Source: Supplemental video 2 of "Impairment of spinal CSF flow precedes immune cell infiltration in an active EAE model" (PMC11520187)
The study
The authors follow cerebrospinal fluid (CSF) tracers in mice with experimental autoimmune encephalomyelitis (EAE, a multiple sclerosis model induced with MOG35-55 peptide) and in naïve mice, at several disease stages.

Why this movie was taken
It shows one anaesthetised mouse at the EAE peak stage (hindlimb weakness or paralysis, day 17-21 after immunization; CCR2-RFP x CX3CR1-GFP strain). A near-infrared tracer, P40D800 (40 kDa, PEGylated), was infused into the left lateral ventricle of the brain. The back was then imaged through shaved, intact skin, roughly over vertebrae T10-T12. Brightness reports tracer. Single view: rostral is left, caudal is right, as labelled. The circle marked 1 is probably the region used to measure intensity. One image every 30 s; the printed clock is acquisition time, 0 to about 46.5 min, and the last frame is 60 min after infusion. Scale bar 1000 µm.

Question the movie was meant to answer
Does tracer signal in the thoracic spine change over the hour after infusion, and if so, when and where?

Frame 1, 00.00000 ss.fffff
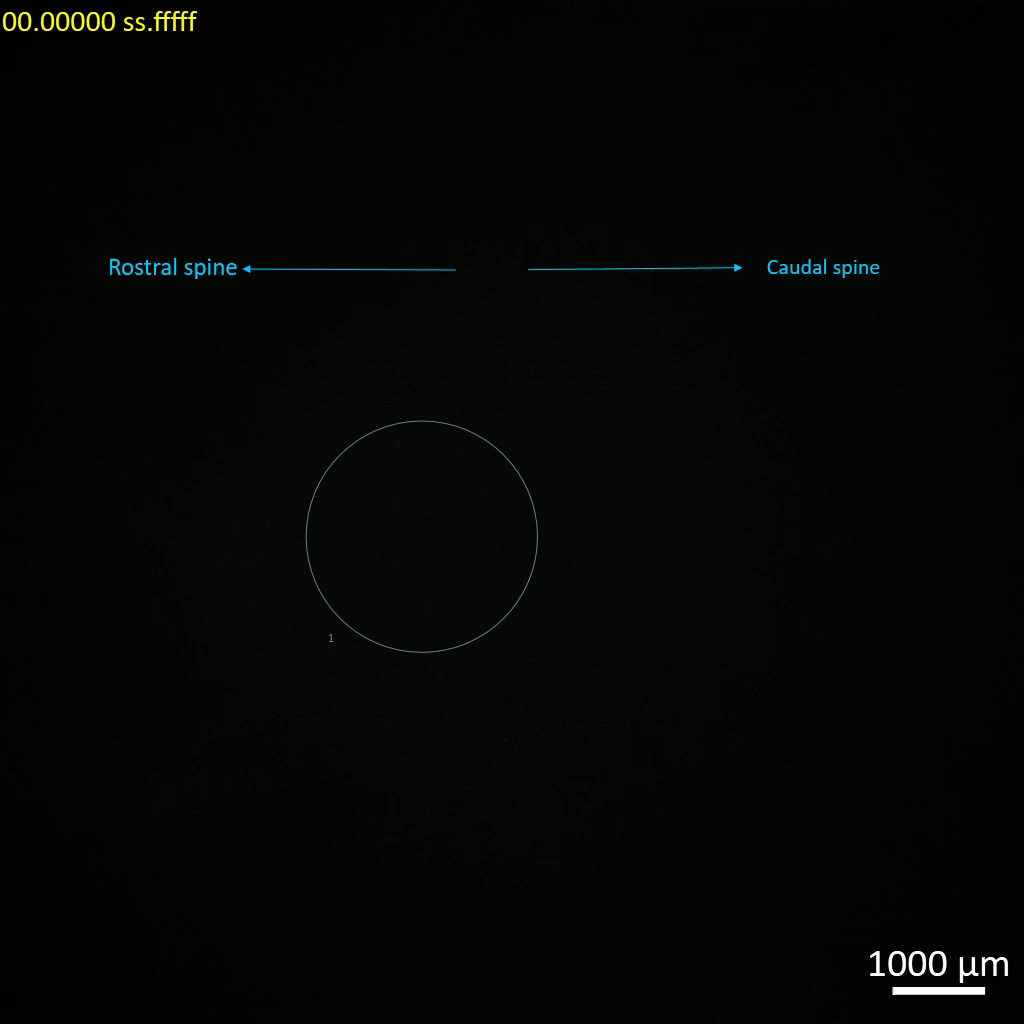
The CSF of this mouse is a continuous fluid, made largely by the choroid plexus, that runs from the brain ventricles into the subarachnoid space around the brain and spinal cord. It normally leaves along cranial and spinal nerve roots and meningeal routes toward lymphatics. P40D800 is too large and hydrophilic to cross vessel walls readily, so in other work such PEGylated tracers report bulk CSF flow and lymphatic outflow. Tracer placed in the left lateral ventricle must pass through the ventricles and cisterns and then descend the spinal subarachnoid space to reach T10-T12.

At peak EAE, T cells and monocytes typically infiltrate the cord and its meninges, and the paralysis reflects damage there. Swelling, adhesions or altered outflow could slow this descent, which the recording can test, although one animal cannot establish it.

At present the thoracic spine holds no detectable tracer: the measured region is as dark as the surrounding back, with no midline band along the rostrocaudal axis. If the last frame is 60 min after infusion, the clock starts about 13 min after it, so tracer has probably not yet arrived in quantity. Skin, muscle and bone scatter and absorb light, so a small amount could still be hidden.

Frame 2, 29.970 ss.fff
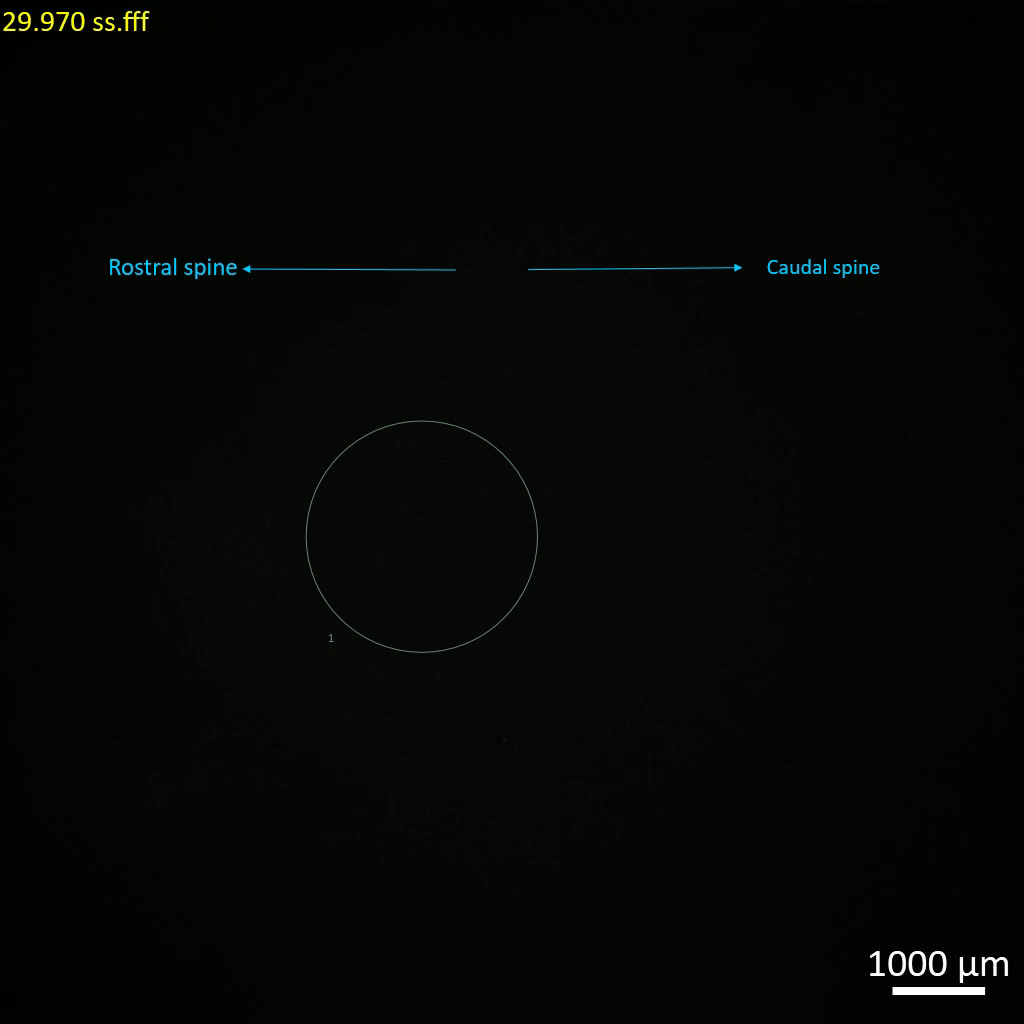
The thoracic subarachnoid space still carries no detectable tracer 30 s later: the measured region and the tissue rostral and caudal to it remain as dark as before, and no front enters from the rostral side, where tracer descending from the brain should appear first.

So short an interval says little about whether CSF flow is impaired. Spinal CSF moves back and forth with each heartbeat and breath, while net transport of a solute down the cord comes from the slower mixing and drift left over, which in rodents generally takes minutes. An unchanged half minute therefore fits tracer that is still confined to the brain and upper spine, and equally fits a descent slowed by inflamed meninges or a swollen cord. Its main use is as a second baseline reading, against which any later rise at T10-T12 can be judged.

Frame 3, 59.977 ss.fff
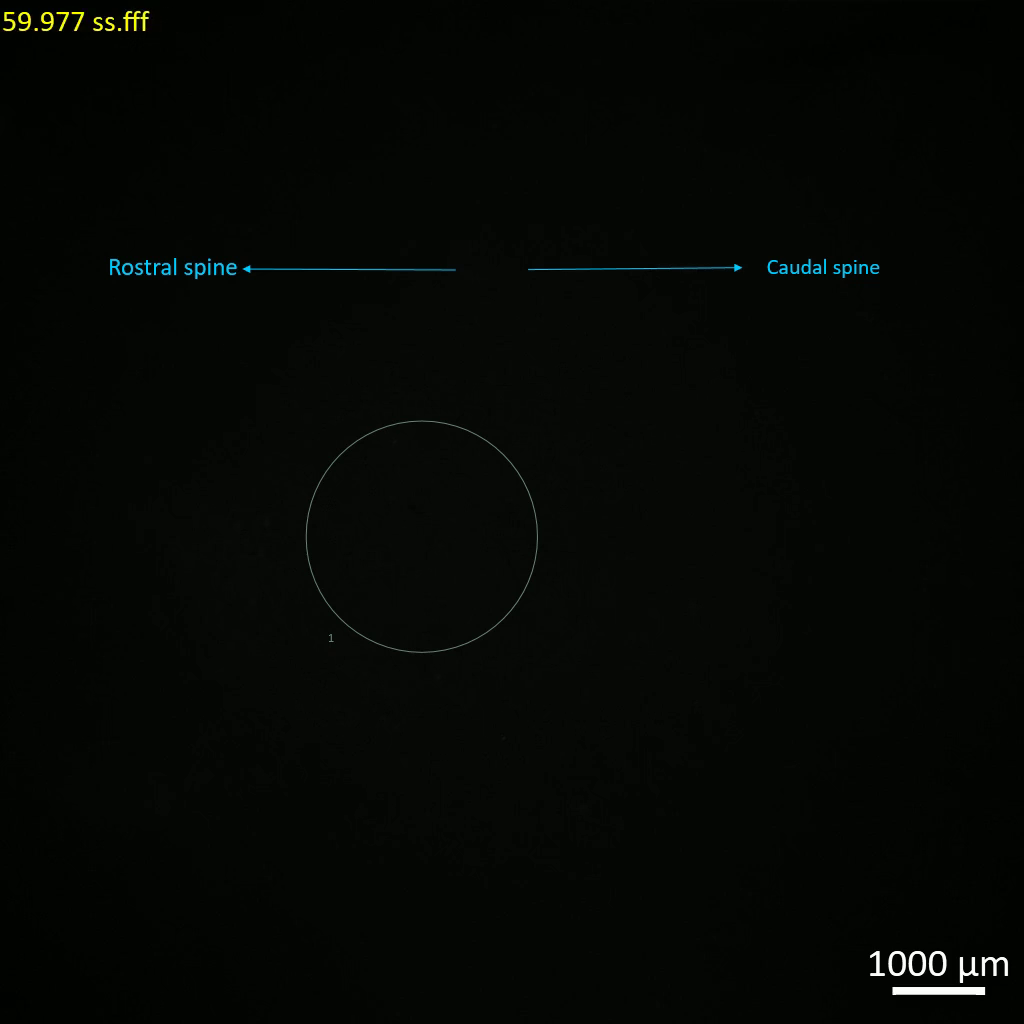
The thoracic spine shows no tracer arrival after one minute of recording: the measured region remains as dark as the tissue around it, and no band has formed along the spinal axis from either the rostral or the caudal side.

Three matching readings make the baseline steadier, but they do not yet separate slow transport from blocked transport. If the clock did start about 13 min after infusion, the tracer has had roughly 14 min to leave the ventricle, and whatever has entered the spinal subarachnoid space is either still rostral to T10-T12 or too dilute to be seen through skin, muscle and bone. Some tracer may also be leaving the CSF near the skull base or cervical spine before it can descend, but those regions lie outside this view. Only the later course, compared with naïve mice, could point to an effect of EAE.

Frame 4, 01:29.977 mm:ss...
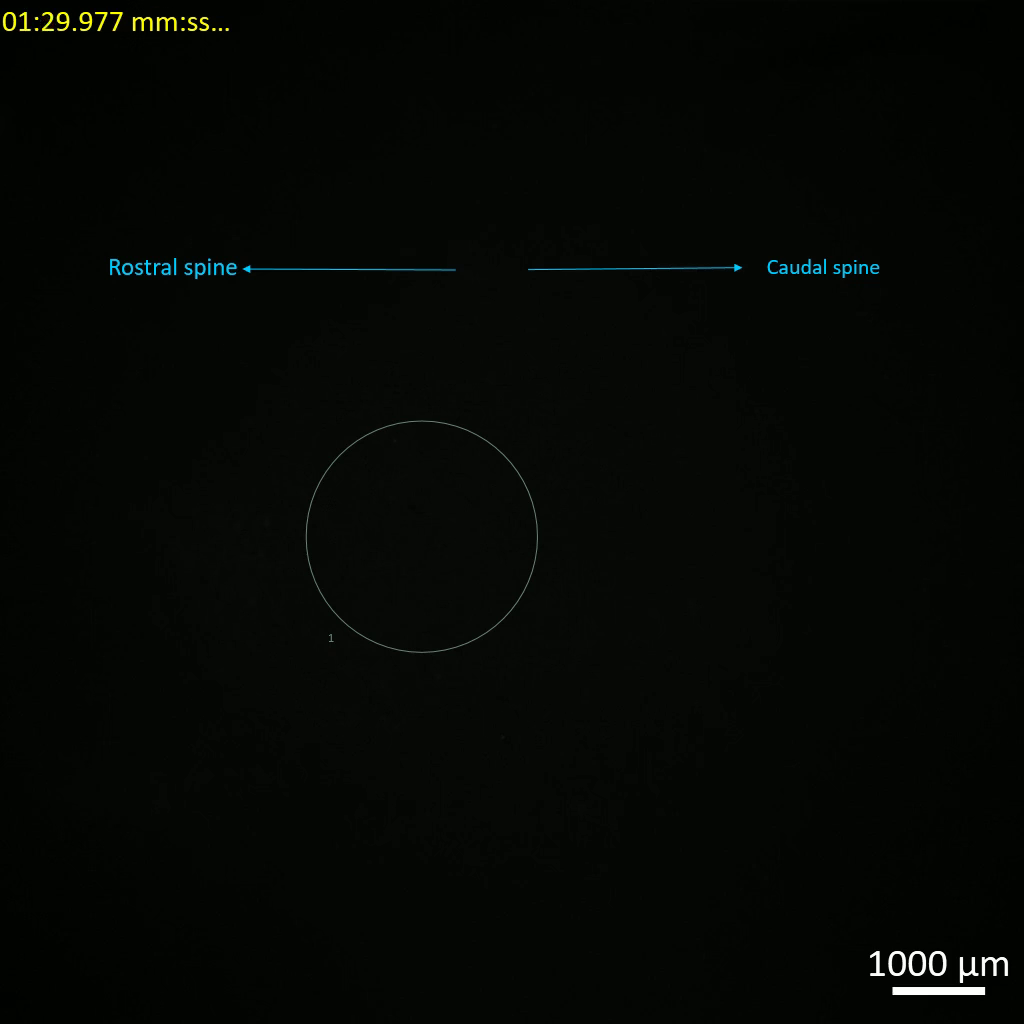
The thoracic CSF space did not visibly change over this half minute: the measured region and the back tissue rostral and caudal to it stay as dark as in the earlier readings, so tracer has still not reached T10-T12 in detectable amounts.

The lack of any gradual rise adds a little. Tracer that spreads along the cord by pulsatile mixing should arrive as a diluted, blurred front, and its leading edge would probably show first as a faint brightening on the rostral side. None is seen after 90 s, so the detectable part of any such front probably lies above this level, if tracer is descending at all. The tissue also shows no diffuse brightening of the kind expected if much tracer had already drained into blood and was circulating through skin and muscle, although a low blood level could go unseen here.

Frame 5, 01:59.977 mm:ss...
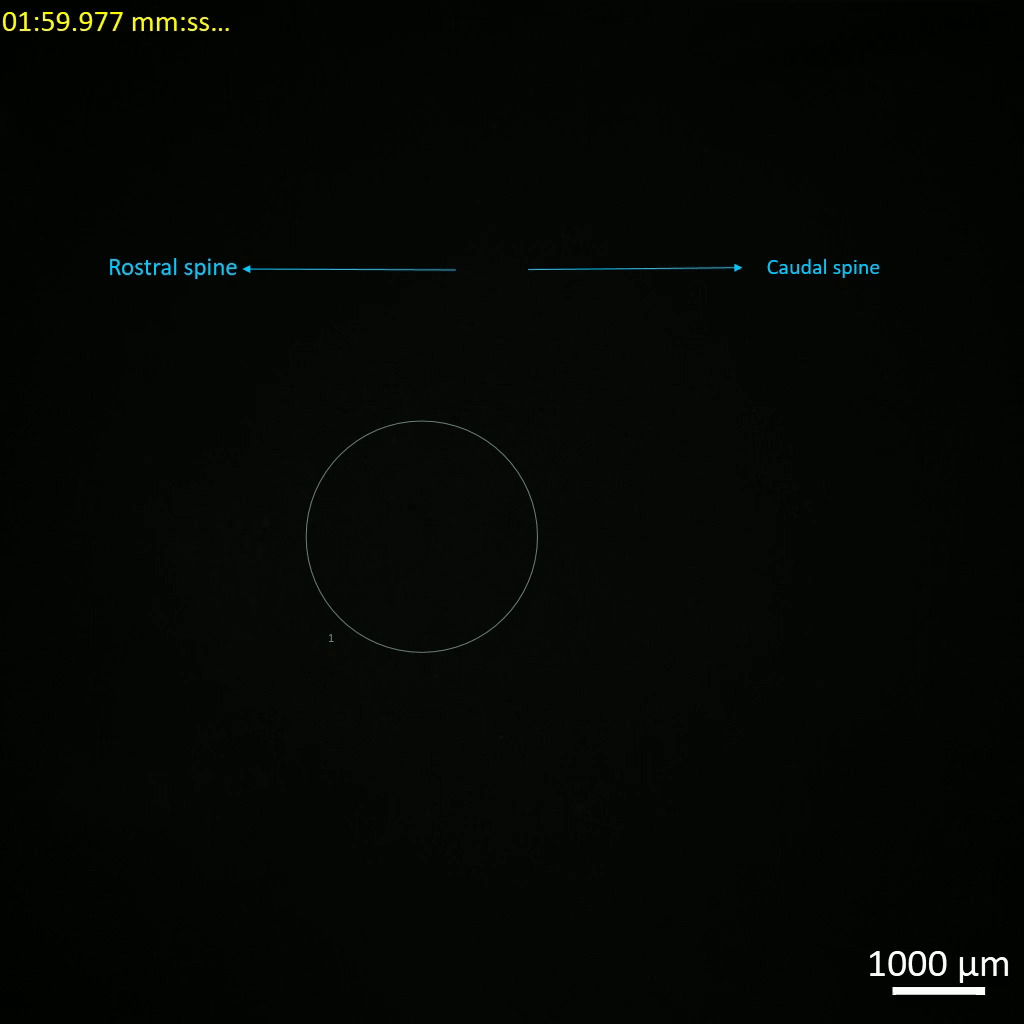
The thoracic CSF space shows no tracer arrival at two minutes: the measured region and the tissue along the spinal axis on both sides of it are as dark as 30 s earlier, with no change beyond flicker between frames.

The tissue beside the spine is informative too. In other work, some CSF tracer leaves the spinal canal along nerve roots and drains to nearby lymph nodes, so tracer leaving at this level might show as paired, segmental spots flanking the midline. None is visible, so neither filling of the canal nor local outflow from it can be detected yet. That fits tracer still being upstream, about 15 min after infusion if the inferred start time is right. It does not show that EAE has blocked the route, because a healthy mouse could look the same this early.

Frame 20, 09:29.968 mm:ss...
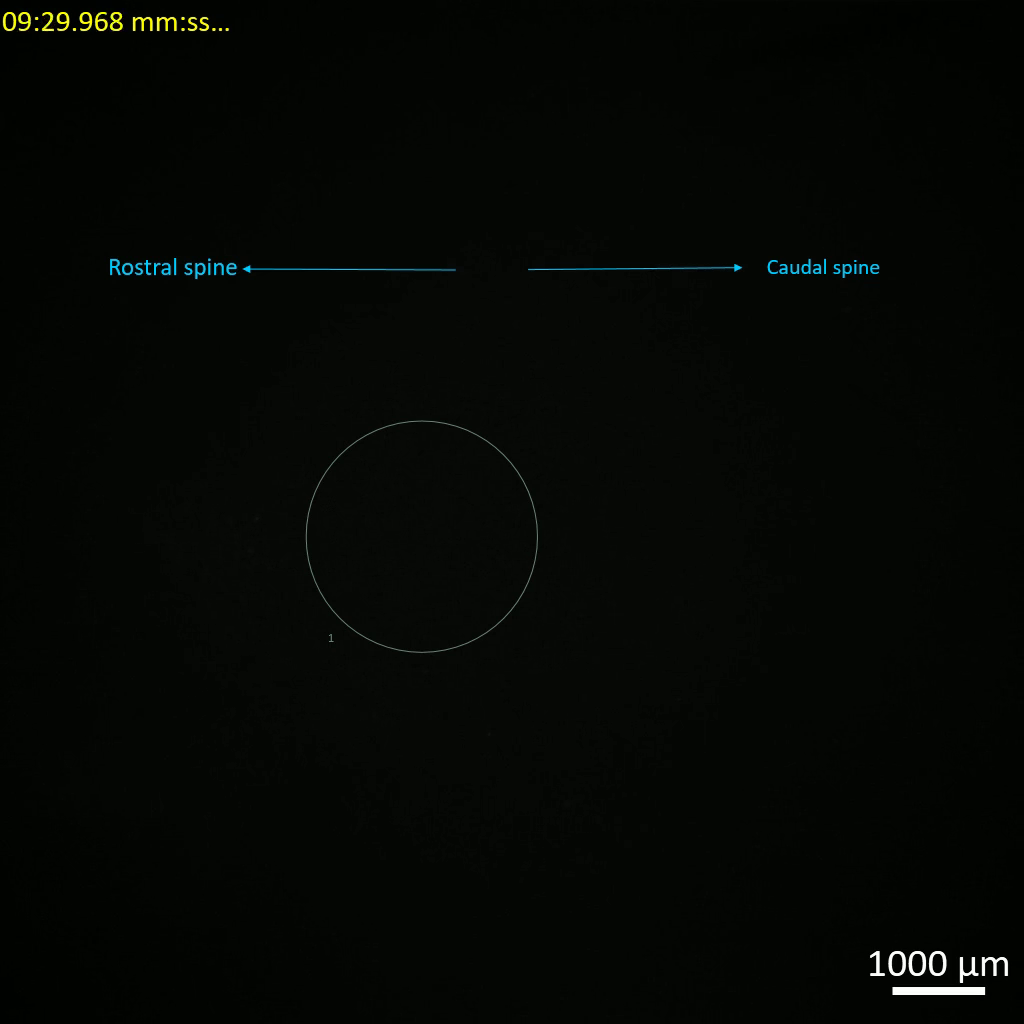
The thoracic CSF space still receives no detectable tracer after a further seven and a half minutes; instead, the back tissue dims by a few percent, most clearly in the brighter tissue around the measured region. No front, midline band or segmental spots appear. The faint starting glow is therefore probably mostly tissue autofluorescence that bleaches under illumination, as in other mouse work with PEGylated near-infrared tracers (PMC5681558). A very small early arrival could be masked by this loss.

This longer interval carries more weight than the half-minute steps, because pulsatile mixing and drift have had time to move solute some distance. By about 23 min after infusion, if the inferred start is right, the study's naive mouse had risen to nearly four times its starting signal around its measured region. Anaesthesia, which lowers CSF transport and stills the body movements that help mix it, is therefore a poor explanation on its own if both mice were prepared alike. Inflamed meninges or a swollen cord could hold tracer back, but failed infusion or tracer loss by cranial routes would look the same.

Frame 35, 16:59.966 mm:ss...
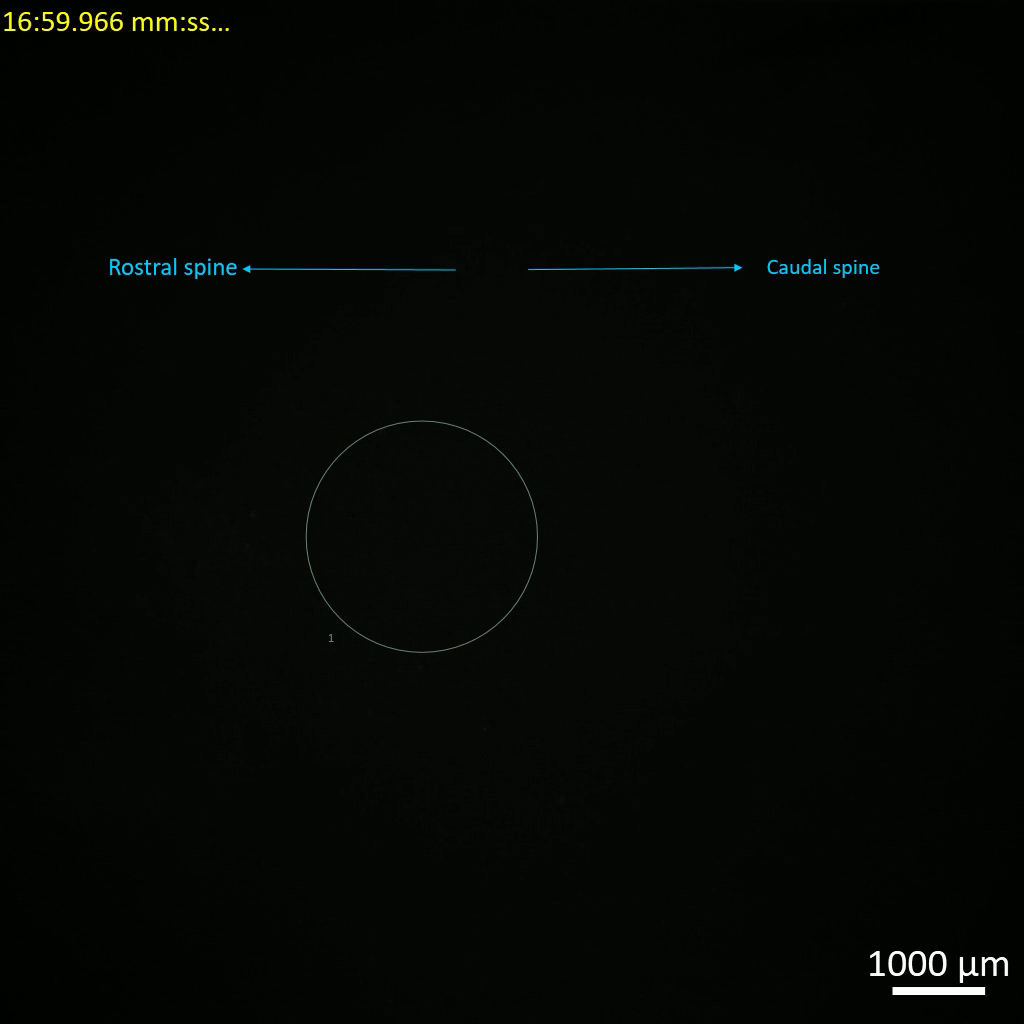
The thoracic CSF space still shows no detectable tracer, now about 30 min after infusion if the inferred start is right. The measured region and the tissue along the spinal axis hold the level they had settled to by 9.5 min, neither dimming further nor brightening.

Half an hour brings a competing process into play. In healthy anaesthetised mice, a closely related PEGylated tracer infused into a ventricle leaves by cranial lymphatic routes and appears in the blood after about 25 min (PMC5681558). Such loss would shrink the pool available to descend, so cranial outflow and slow spinal transport could together keep T10-T12 dark. The back tissue also shows no general brightening from circulating tracer, so blood levels are either low or below detection through skin. At a similar time after infusion the study's naive mouse had brightened about tenfold at this level, despite the same competing cranial outflow. Early filling has therefore failed in this mouse, though one animal of each kind cannot separate an EAE-related obstruction from weak delivery at infusion.

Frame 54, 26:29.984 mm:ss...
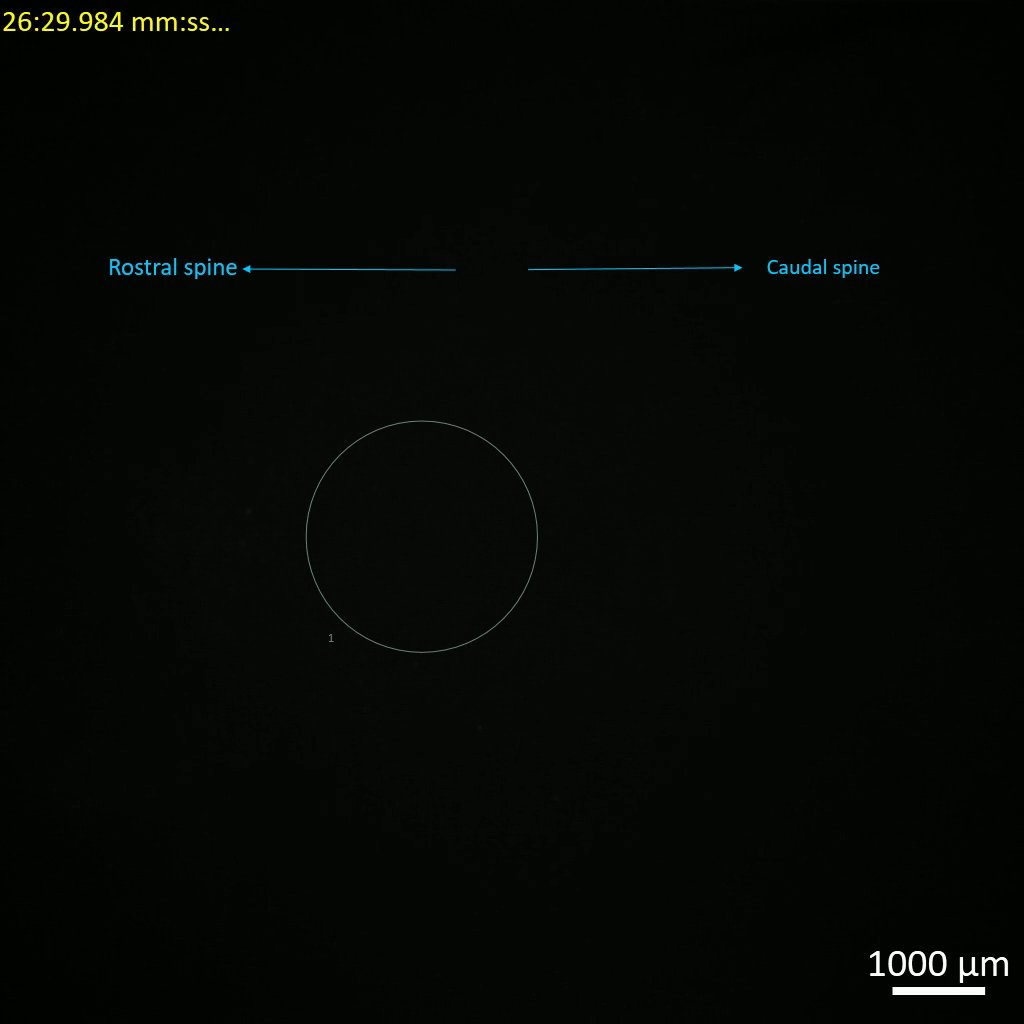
The back tissue around T10-T12 begins to gain signal about 36 to 38 min after infusion, if the inferred start is right, while the thoracic CSF space still shows no filling of its own. The measured region is about 4% above its lowest level, and this gain has held for the past two to four minutes, so it is more than flicker. Tissue rostral, caudal and lateral to the measured region gains by similarly small amounts, without a consistent rostral-to-caudal order, midline band or paired nerve-root spots.

So broad a start fits tracer that has drained into blood and reached skin and muscle better than tracer filling the canal. In healthy mice a similar tracer appears in a leg vein about 25 min after ventricular infusion (PMC5681558); a later start through the back could mean slower outflow here or simply lower sensitivity. Slow drift of the illumination cannot yet be excluded from so small a rise. By this time the naive mouse had brightened more than thirtyfold at this level, so the delay here is not brief: delivery to T10-T12 is very poor in this animal, whether from disease, tracer loss by other routes or a weak infusion.

